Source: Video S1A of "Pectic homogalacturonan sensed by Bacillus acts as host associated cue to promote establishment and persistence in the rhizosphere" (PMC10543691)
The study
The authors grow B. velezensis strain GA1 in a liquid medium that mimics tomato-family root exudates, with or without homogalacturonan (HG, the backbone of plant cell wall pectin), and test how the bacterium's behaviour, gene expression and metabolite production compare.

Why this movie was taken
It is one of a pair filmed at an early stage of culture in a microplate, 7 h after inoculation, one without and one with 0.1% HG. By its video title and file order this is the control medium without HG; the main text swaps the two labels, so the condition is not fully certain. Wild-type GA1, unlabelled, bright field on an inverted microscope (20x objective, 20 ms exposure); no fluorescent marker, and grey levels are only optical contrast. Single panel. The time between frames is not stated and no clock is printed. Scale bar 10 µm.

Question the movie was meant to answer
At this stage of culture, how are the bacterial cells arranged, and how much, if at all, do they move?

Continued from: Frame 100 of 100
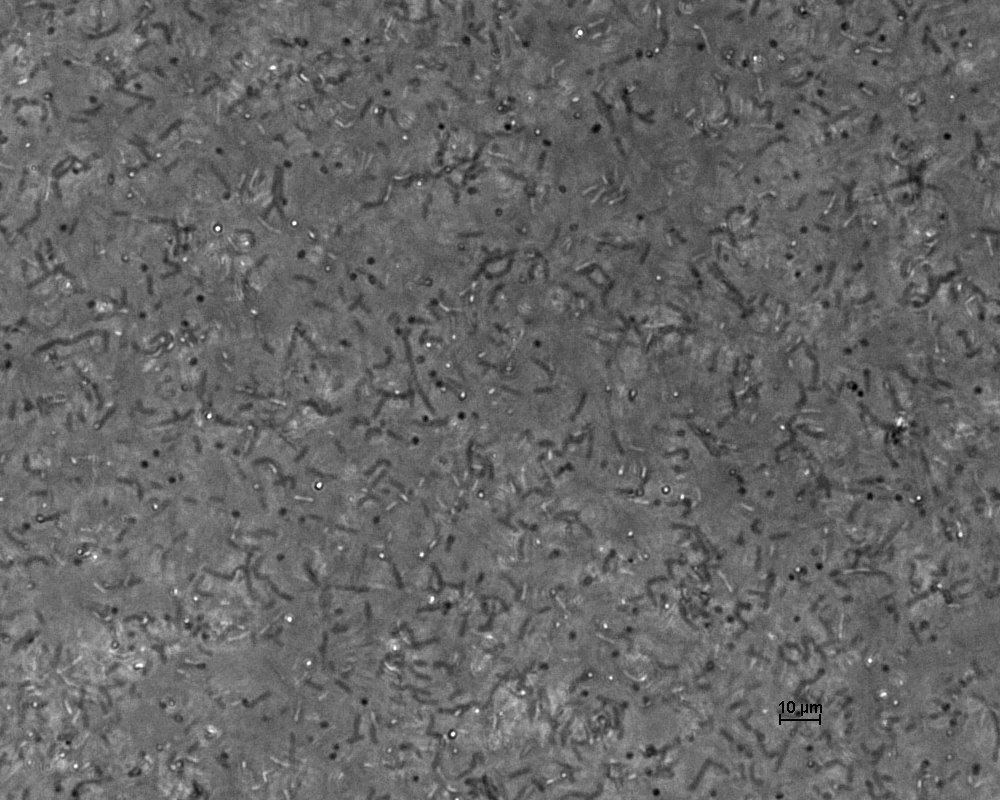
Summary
*B. velezensis* GA1 grows here as a mostly planktonic population with a swimming minority. In the relative *B. subtilis*, the same sigma factor drives flagella and the autolysins that separate sister cells, giving a motile state and a sessile, chained state [PMC13277317]. At 7 h, most cells are single rods or short pairs, alongside bent chains (frame 1). Most small bodies and cell ends that can be tracked shift about 0.2–0.5 µm per frame, and their spread grows roughly in proportion to time, as in diffusion. Against this background some rods and chains run along their own long axis, typically 1–2 µm per frame, in no common direction (frames 1–7, 26–39, 49–59, 57–64, 69–76).

The clearest mover is a chain of roughly 25 µm left of centre: its leading end advances nearly 50 µm between frames 43 and 99, pausing around frames 55–63, while its neighbours show no net drift. A settled minority stays put throughout, including a thick body, a looped pair, a thin filament and two chains on the right. Another long-settled chain, right of centre, fades when other rods cross it but regains its contrast in place. The loose cluster keeps rearranging; rods above the centre close into a ring about 7 µm across by about frame 85. No aggregate spreads.

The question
Arrangement: dispersed rods and pairs, a minority of flexible chains (only about four or five per frame show 15 µm or more in focus), and loose, changing groups without a continuous mat. Movement: three classes coexist, namely held cells, cells that jostle at random, and a minority that makes sustained lengthwise runs. Of 186 elongated cell tracks followed for at least six frames, 18 moved more than 5 µm nearly straight, against about one expected if the same steps had random headings. Lengthwise travel in many directions past still neighbours makes flagellar swimming the best explanation, although flagella are not visible. Very fast swimmers seem rare, as few dark cells appear in only one frame, though this check would miss some. Without the frame interval, speeds in µm/s cannot be given. The partner movie shows cells in clumps, and the same test found one such run among 142 tracks. That fits this being the dispersed, more motile condition, but tracking is harder in clumps, the condition label is uncertain, and one movie per condition cannot establish an effect of HG.

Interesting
1. Some chains travel lengthwise (frames 25–37, 26–39 and 43–99), so cells that have not separated can still move. This departs from a strict split into motile single cells and sessile chains; delayed septum cleavage in motile cells would explain it. I am confident of the movement, less so of the cause. Reporters for flagellin and matrix genes, a membrane dye for septa and a flagellin mutant would test it.

2. The hooked chain right of centre swings and bends with its lower part nearly fixed (clearest at frames 50–59), suggesting a weak, local tether. Confidence is moderate, because depth changes can mimic this. Depth-resolved imaging, gentle flow, and flagellum and matrix mutants could reveal what holds and moves it.

3. *B. subtilis* swims at about 15–25 µm/s [PMC9069135]. If the runs of about 1 µm per frame had that speed, frames would be roughly 40–70 ms apart. This is a guess that the original time stamps could check at once.

4. Some round bodies on the far right stay put to frame 100 while rods pass the chain that ends at them. They could be end-on rods anchored by one pole, spores or debris. I am sure of their persistence but not their identity. Focus stacks, membrane and DNA dyes, and a sporulation reporter could separate these options.

